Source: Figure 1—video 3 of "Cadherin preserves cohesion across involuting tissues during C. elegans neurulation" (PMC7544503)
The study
The authors use live 3D imaging and cell tracking in C. elegans embryos to ask how the head nervous system becomes internalized, and how the neuroectoderm, pharynx and hypodermis (skin) move during this period. They also test the role of the cadherin HMR-1.

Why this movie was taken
It is part of the basic description of head morphogenesis in embryos without an hmr-1 mutation, here looking at the hypodermis and neuroectoderm. One embryo is shown in side view, in one panel. Green is a pan-membrane marker (unc-33p::PH::GFP) outlining cells; red is a histone marker (mCherry; the caption says RFP) in nuclei. The blue arrow and the on-screen label "Skin/Neuroectoderm Interface" point out where the hypodermis edge meets the neuroectoderm. The study examines about 60 min between the last neuron divisions and first axon outgrowth (roughly 300 to 360 min post-fertilization), but this movie's exact times and frame interval are not stated. Some frames are repeats. Scale bar 10 µm according to the caption; none is visible in the frames checked.

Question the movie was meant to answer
How do the edge of the hypodermis and the neighbouring neuroectoderm behave relative to each other over time?

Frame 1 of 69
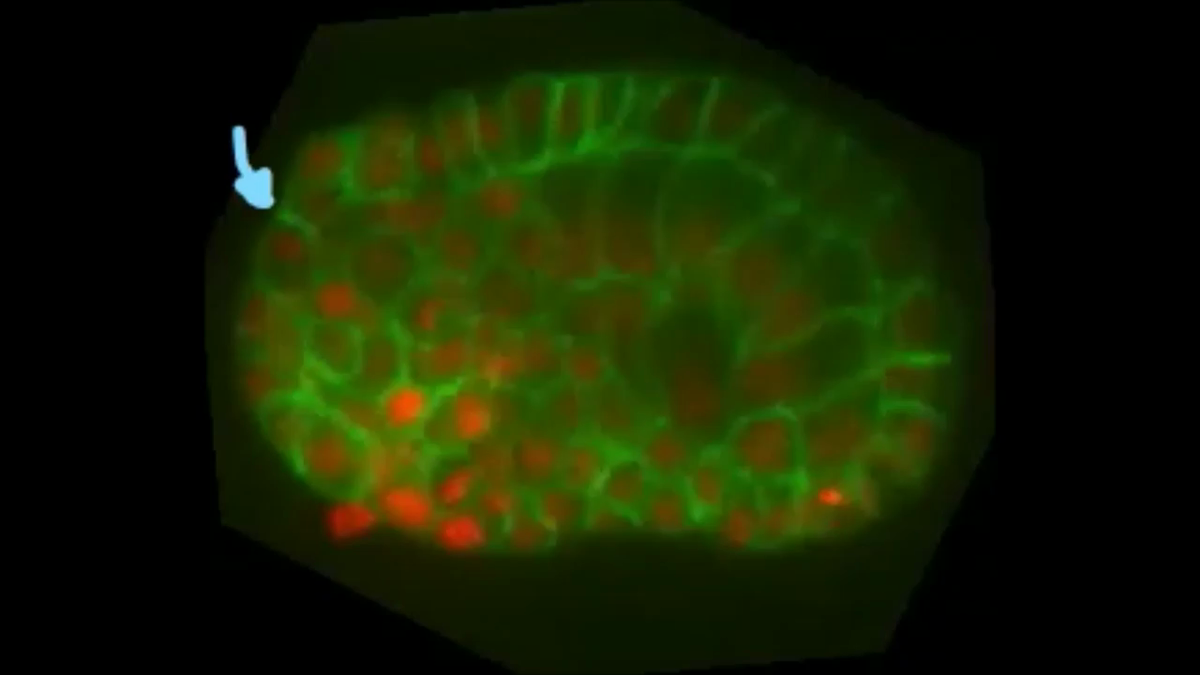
This is a C. elegans embryo at the point when its head must change from exposed neural precursors to a brain wrapped in skin. Neuroectoderm forms the outer surface of the anterior and ventral head, hypodermis covers the dorsal side, and the pharynx and gut primordia lie inside. In other work, hypodermal cells spread ventrally and anteriorly, and cadherin-based junctions containing HMR-1 hold epithelial neighbours together. The movie asks what happens at the border: the skin could glide over stationary neuroectoderm, or the two tissues could stay joined edge to edge and move together.

At the start, the skin has not yet covered the head. Along the dorsal side, the membrane marker outlines a row of tall hypodermal cells standing on a continuous basal boundary, and this sheet gives way at the marked anterior-dorsal interface to smaller, rounder cells, which reach the embryo's surface around the nose and below. Large interior cells with widely spaced nuclei are probably intestine. Small, crowded nuclei pack the anterior and ventral regions, as expected after many rounds of neuronal division. Several ventral head nuclei have much stronger histone signal; they could be condensed, dying or dividing cells, or simply express more reporter, and one frame cannot decide. No neurites are evident.

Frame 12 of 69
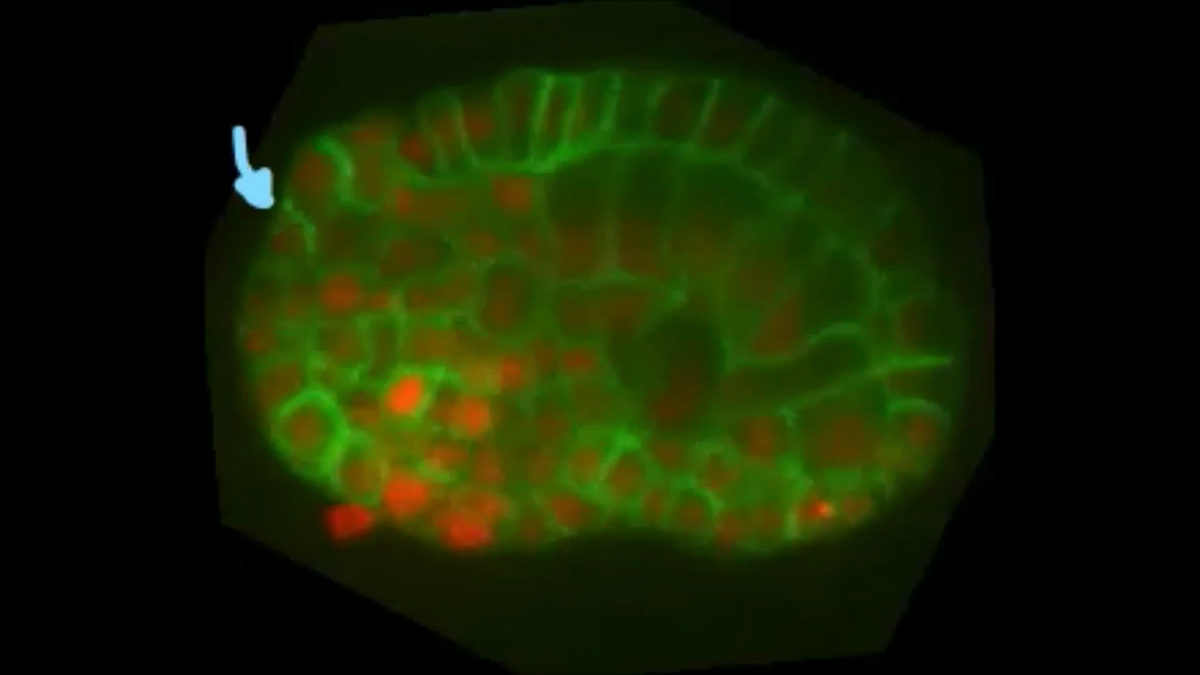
The skin and neuroectoderm remain joined edge to edge, and the border has barely moved, although the dorsal skin behind it has already started toward the nose. The tall dorsal cell walls shift forward by about 2% of the embryo's length, while the foremost hypodermal cell moves only slightly, with no gap opening ahead of it and no skin sliding over its neighbour. The membrane at the junction now runs deeper between the two tissues as a sharper line. The contact may be lengthening, or the plane may cut it better; either way, the membrane marker cannot show whether HMR-1 has accumulated there.

The neuroectoderm is more active than the border. Near the ventral nose, one large round cell is followed by two adjacent cells whose nuclei flank its former position. This could be one of the last divisions; its nucleus narrows slightly beforehand, but I see no chromosome plate, and a neighbour entering the plane would look similar. The largest strongly histone-positive ventral nuclei persist with little change, so nothing yet shows them dividing or dying. A smaller, dense histone body beside them spreads and fades, as chromatin would after division, although leaving the plane would look the same.

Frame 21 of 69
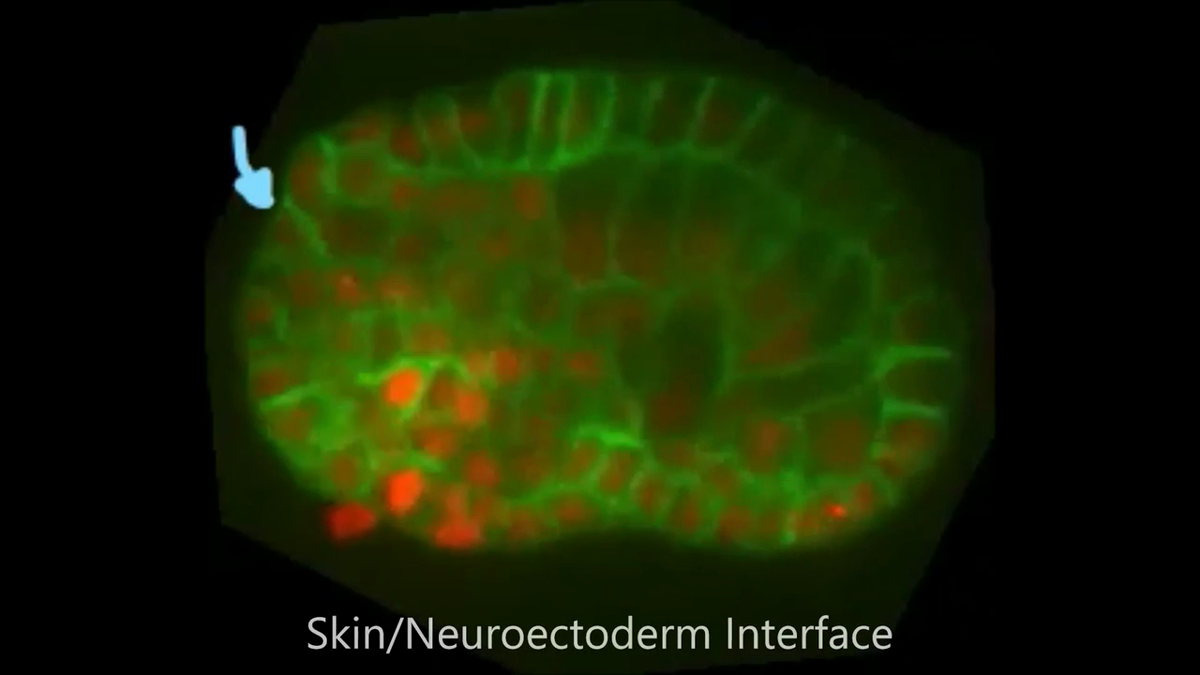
The skin edge and neuroectoderm stay in direct contact, and the border holds its place at the surface while the cells around it reshape. The junctional membrane, kinked before, is now longer and straighter, slanting inward between the two tissues. Tension along the contact could straighten it, or the section may simply cut it better. Behind it, the next cell has a rounder outline and its front membrane lies slightly nearer the nose, so the cells behind the edge are probably shifting or changing shape without the edge yet advancing.

At the ventral nose, the more anterior of the two cells that replaced the large round cell has lost its own rounded outline, and a membrane now runs inward from the surface, giving its neighbours more tapered shapes. In other tissues such narrowing can precede ingression, but I do not see a cell leave the surface. One ventral nucleus has become more compact with a stronger histone signal. Chromosomes condensing for division would look like this, as would a dying nucleus or one moving into focus, and no daughter pair appears beside it.

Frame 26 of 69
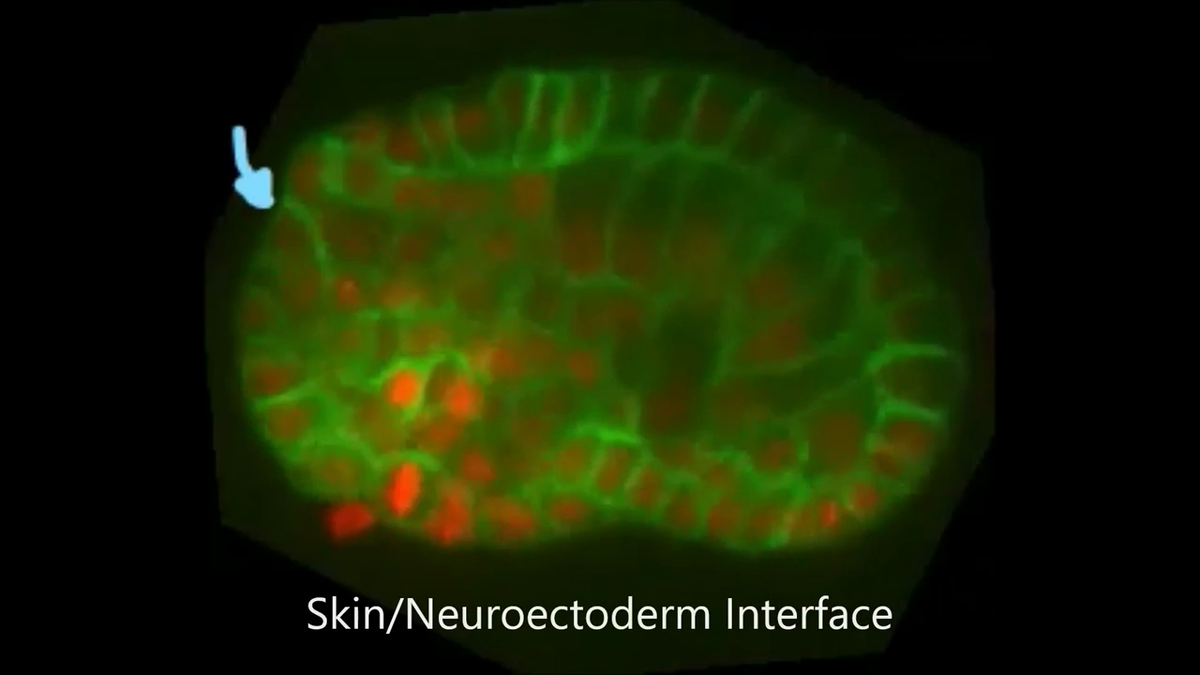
The skin and neuroectoderm keep their edge-to-edge contact, and the surface end of the border stays put while its inner part reshapes. The junctional membrane was nearly straight and now curves, reaching deeper between the border cells. A contact under tension stays straight only if the cells on its two sides press equally, so the bend suggests unequal pressure or rounding of the neighbours, unless the contact is tilting through the plane; it does not tell us how large the tension is. The foremost skin cell has made no clear advance. The ventral surface at mid-body also dips in slightly further, so the embryo's outline is beginning to change away from the border.

In the ventral head, the strongly histone-positive nucleus has narrowed into a compact bar, with clear cytoplasm beside it and an arched membrane above. This looks like a metaphase plate seen edge-on in a rounding neuroectodermal cell, so mitosis is now the likeliest reading. A condensing, dying nucleus remains possible; separating daughter chromosomes would settle it. The other bright nucleus deeper in the head remains compact and oval without forming a plate.

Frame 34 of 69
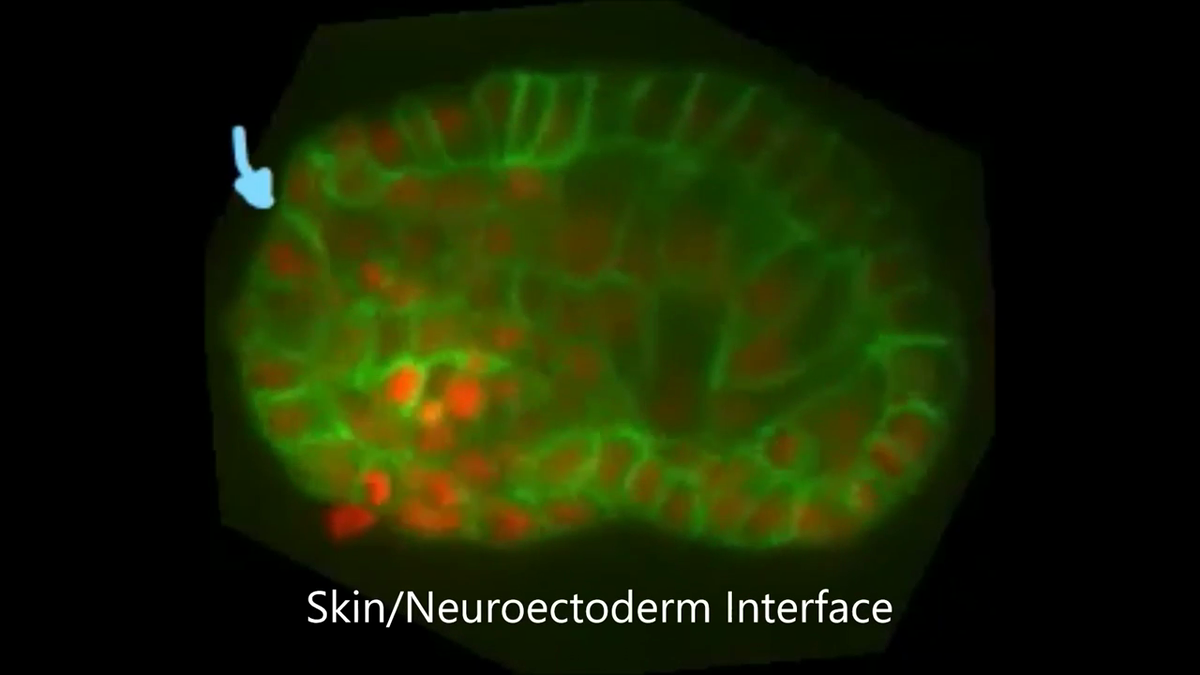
The skin sheet keeps shifting toward the nose, and its border with neuroectoderm now begins to follow, still joined. Dorsal hypodermal walls lie about 2% of the embryo's length farther forward, and the cell behind the edge has a deeper, cup-shaped base. The border's surface end moves ventrally by only about 1%, probably the start of its advance, with no gap or overlap. The rear cells have again moved more than the edge, so the front of the sheet may be compressed against its neighbour. Just ahead, the neuroectodermal cell has a rounder inner outline and a much brighter nucleus, which appears in one step where the nucleus had been dim. A deeper neighbour may have moved up to the border, or the plane may have tilted, so this cell need not be the one that bordered the skin before.

In the ventral head, the chromatin bar first broadened, then was replaced by a compact crescent on its anterior side and a dimmer nucleus on its posterior side. This spacing fits chromosome separation in a late neuroectodermal division and makes death less likely; the posterior partner is less certain. A small new body carrying both markers between the two bright deeper nuclei could be a dying-cell fragment or simply another cell entering focus.

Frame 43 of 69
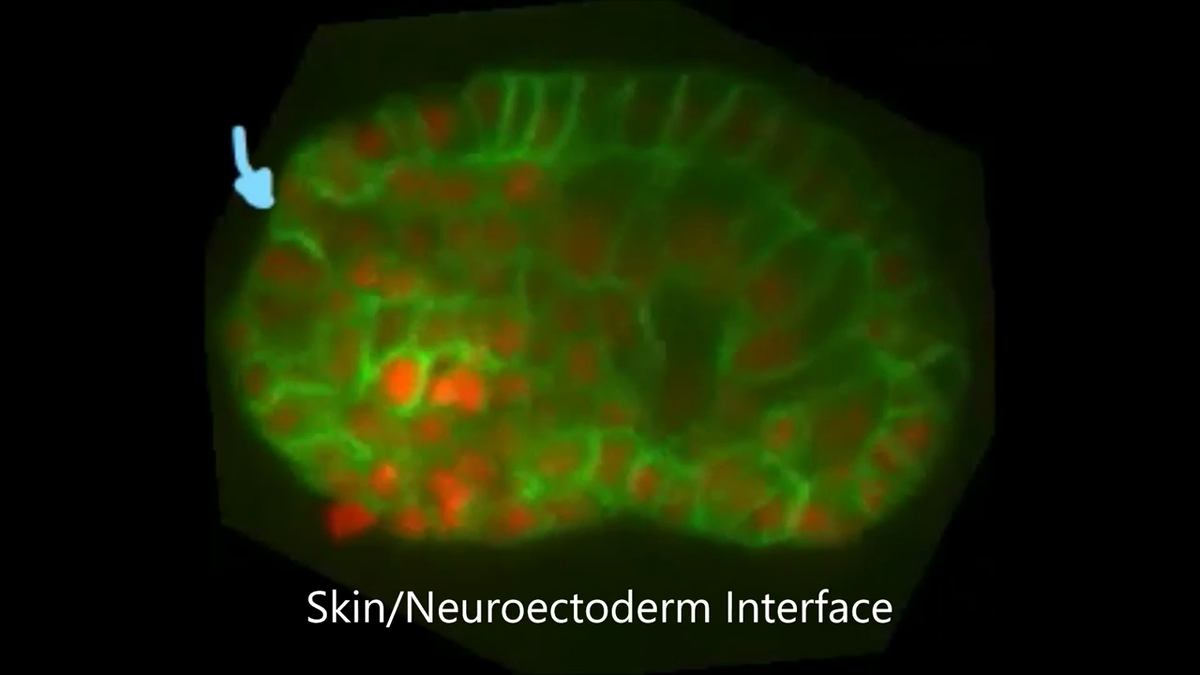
The skin edge is now clearly advancing, and the neuroectoderm moves with it. The surface end of their shared membrane shifts along the nose toward the ventral side by about 3% of the embryo's length, while its inner end stays nearly fixed, turning the steep contact into a flatter arch. No gap or overlap appears, so the two tissues probably move as a joined sheet. The tall dorsal walls move forward by only about 1%, so the edge has stopped lagging behind them and the cup-shaped cell behind it spreads into a shallower outline, which argues against further crowding at this moment. The neuroectodermal cell just ahead may be compressed along the surface, since its nucleus is wider and flatter. Whether the skin pushes or neuroectoderm pulls inward is unclear.

In the ventral head, the chromatin crescent first forms a compact bar, then a smaller, rounder body, while a histone-rich arc appears briefly behind it. This may be a second division, leaving the earlier daughter pairing uncertain. The small body deeper inside now abuts the posterior bright nucleus, which could fit corpse engulfment, but no membrane shows it enclosed.

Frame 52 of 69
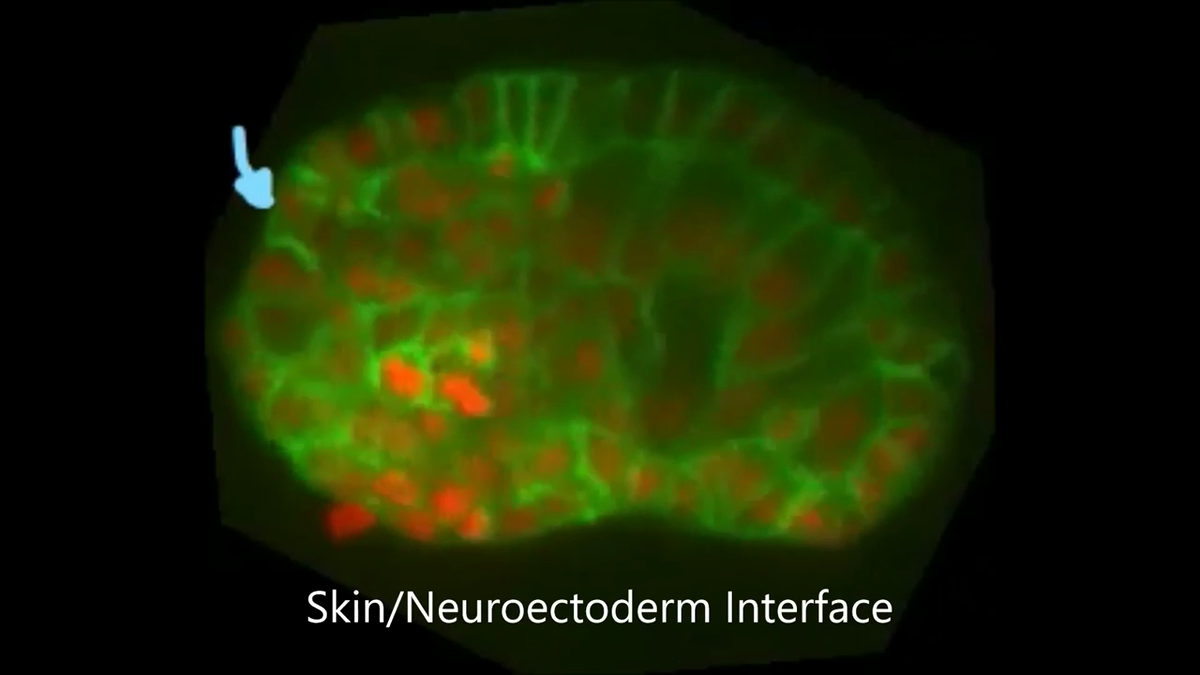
The skin edge creeps a little farther ventrally along the nose and then holds, with the neuroectoderm attached. Both ends of the shared membrane have shifted slightly, as has the neuroectodermal nucleus just ahead, without a gap or overlap. This strengthens the joined-sheet reading, though it doesn't show which tissue supplies the force. Behind the edge, the shallow cup has given way to short, patchy membranes, so those cells are reshaping or leaving the plane, while skin nuclei farther back continue toward the nose. Several tall dorsal cells now taper toward closely spaced bases. This may reflect the dorsal intercalation known from other work, but oblique sectioning could also produce it.

In the ventral head, the small rounded chromatin body becomes broader and dimmer, fitting decondensation after division better than death. Behind it, the histone-rich arc has resolved into two bodies, one at the surface and one deeper, as a second division would leave them. The two bright deeper nuclei become elongated and tilted with uneven outlines. Chromosome condensation or the start of death could do this, and the small body, no longer distinct, may be adding to the posterior one's length. Dorsal to it, a spot carrying both markers brightens; it could be corpse material, but engulfment remains unproven.

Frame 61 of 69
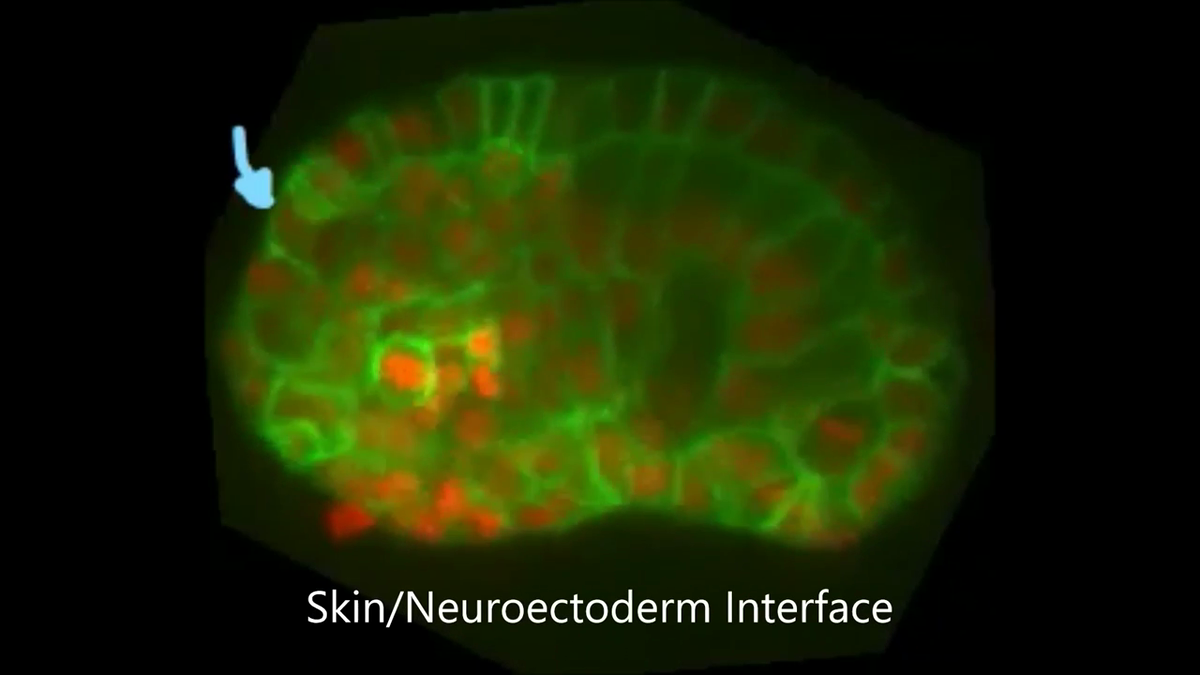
The skin continues toward the nose while its border with neuroectoderm inches ventrally, and the two tissues remain joined. Dorsal skin walls move forward somewhat more than the border, roughly 2% against 1.5% of the embryo's length, so any crowding behind the edge is slight. The shared membrane flattens from an arch to a thinner, straighter line, and the neuroectodermal nucleus just ahead shifts slightly with it. Behind the edge, patchy membranes give way to a rounded cell outline, probably a cell coming into the plane or rounding up.

Deeper in the head, membrane signal now rings the anterior bright nucleus, whose chromatin first looks bent and then oval, with clear cytoplasm between it and the ring. A cell rounding up for mitosis would look like this, and so would a dying cell that has rounded up or been engulfed. The posterior bright nucleus first becomes a smooth, more upright bar, then is replaced by a small compact body with a dimmer one on its anterior side. Separating chromosomes, fragmentation or a shifting plane could each explain that change.

In the posterior body, a large rounded cell's diffuse nucleus condenses into a bar that then tilts, a probable metaphase plate. Some cells outside the head are therefore apparently still dividing.

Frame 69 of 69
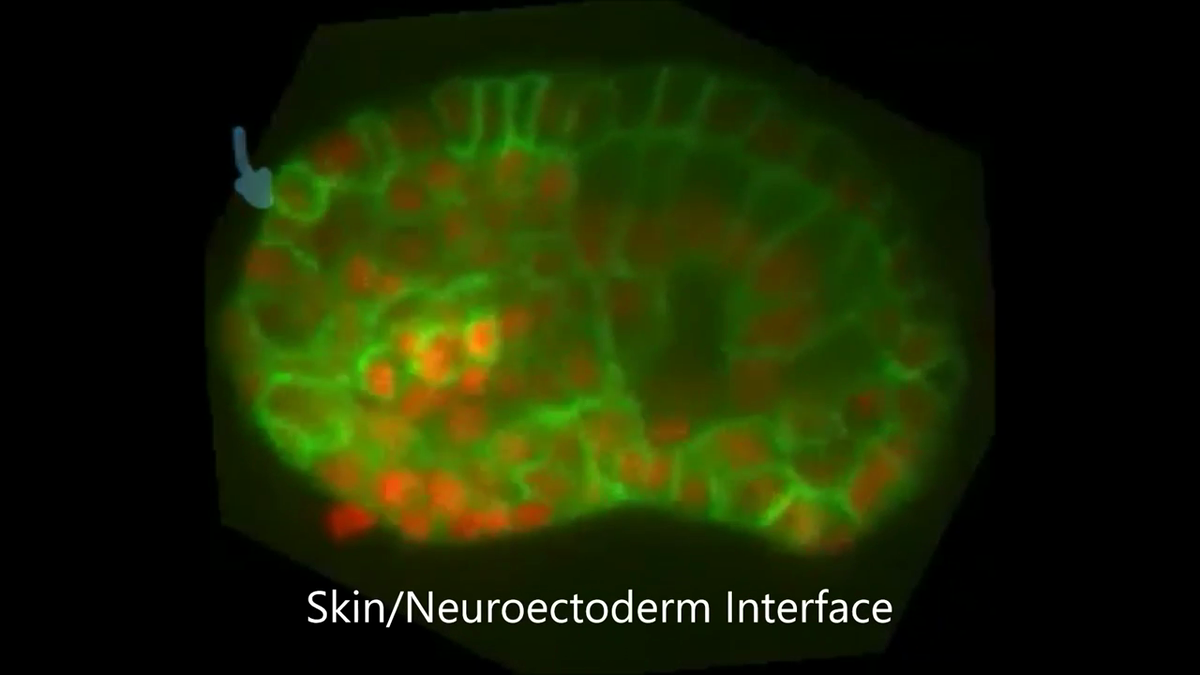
The skin and neuroectoderm end the movie still joined, and their border has stopped advancing. The shared membrane looks longer and slightly kinked, and its surface end hardly moves, if anything slipping back by about 1% of the embryo's length, with no gap or overlap. Behind it, the rounded cell resolves into a compact ring closer to the nose, while dorsal skin walls creep forward by about as little. Crowding behind the edge is plausible again, though a changing section could also sharpen that ring. The mid-body ventral surface dips in further as this happens. Overall, the movie favours coordinated movement of attached tissues over free gliding; it cannot identify the adhesion molecule or the source of force.

Deeper in the head, the ringed bright nucleus stays whole, then within one step is replaced by smaller, separated histone bodies, the most anterior with its own membrane ring. Their unequal sizes would suit a fragmenting corpse, but the earlier rounding suits a division just as well, and a focal shift is also possible; the movie does not decide.

In the posterior body, the probable metaphase plate gives way to chromatin at both ends of an hourglass-shaped cell, brighter at the dorsal end and faint at the ventral end. The cell then separates into two compartments, which makes this the movie's clearest division.

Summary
Before the head is enclosed, neuroectoderm forms its anterior and ventral surface, and dorsal hypodermis must extend over it. In other work, cadherin junctions help join epithelial neighbours, and amphid neurons are attached to the front edge of the migrating skin, redundantly through DYF-7, SAX-7, HMR-1 and DLG-1 (PMC6400498). Exact times are unknown, so I use frame numbers; the 69 frames hold only 17 distinct images.

From frames 1 to about 29, the border did not advance, while its shared membrane lengthened in section, straightened and then curved. Dorsal skin walls were already creeping toward the nose, by about 4% of the embryo's length. By frame 34 the border had begun a ventral shift, largest between frames 34 and 43. It covered 6 to 7% of embryo length by frame 61, then stopped or slipped back slightly by frame 69. The contact tilted and flattened, and from frame 34 the neuroectodermal nucleus just ahead shifted in the same overall direction. Over the whole movie, dorsal walls travelled about 10% of embryo length, farther than the border. The excess built up mainly before and after the border's advance; during it the two moved by similar amounts. Cells behind the edge may therefore have crowded, reshaped or left the plane, chiefly at the beginning and end.

Neuroectoderm also remodelled: chromatin in the ventral head changed in ways that fit late divisions, while two bright deeper nuclei gave way to smaller bodies, either corpses or daughters. A large posterior cell went from a metaphase plate to two chromatin masses and two compartments. The mid-body ventral surface, already slightly hollow at frame 1, became almost twice as deeply indented by frame 69.

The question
The hypodermal edge and adjacent neuroectoderm stay in contact and shift together, modestly, toward the ventral side of the nose. No gap or overlap appears. Frames 1 and 21 show the early contact; frames 34 and 52 show the border and the neuroectodermal nucleus beneath it displaced together; frame 69 shows them still joined. This favours attached tissues moving as a sheet over skin gliding across stationary neuroectoderm.

The answer is partial. It comes from one section of one embryo, cells could cross the plane, and the border moves little. The bright nucleus at the border appears in one step at frame 34, so the same neuroectodermal cell may not have bordered the skin throughout. The movie cannot show which tissue supplies force, or whether HMR-1 holds the contact.

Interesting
1. The ventral body surface folds inward as dorsal skin moves toward the nose (frames 21 to 69). Elongation or ventral tissue movement could shape both. The deepening is clear but small, from about 3% to 5% of embryo length; a mechanical link is a guess. Test by tracking both in 3D, then laser-cutting dorsal skin and measuring the fold.

2. A strongly histone-positive body at the anterior-ventral surface, with almost no membrane-marker signal, stays in place throughout while nearby nuclei rearrange. It may be a polar body held by the eggshell, or a shed cell. Immobility is clear; identity is low confidence. Test by tracing it back to meiosis or through the lineage. If shell-bound, it could help distinguish tissue movement from embryo rotation.

3. Two bright deep head nuclei become elongated and uneven by frame 52, one then sits in a rounded, membrane-ringed cell, and several bodies, some ringed, occupy that region at frame 69. Late division and corpse fragmentation after engulfment are about equally plausible. Test with full stacks, lineage tracing, an engulfment reporter such as CED-1::GFP, and *ced-3* mutants: corpses should be lost, whereas divisions should remain.

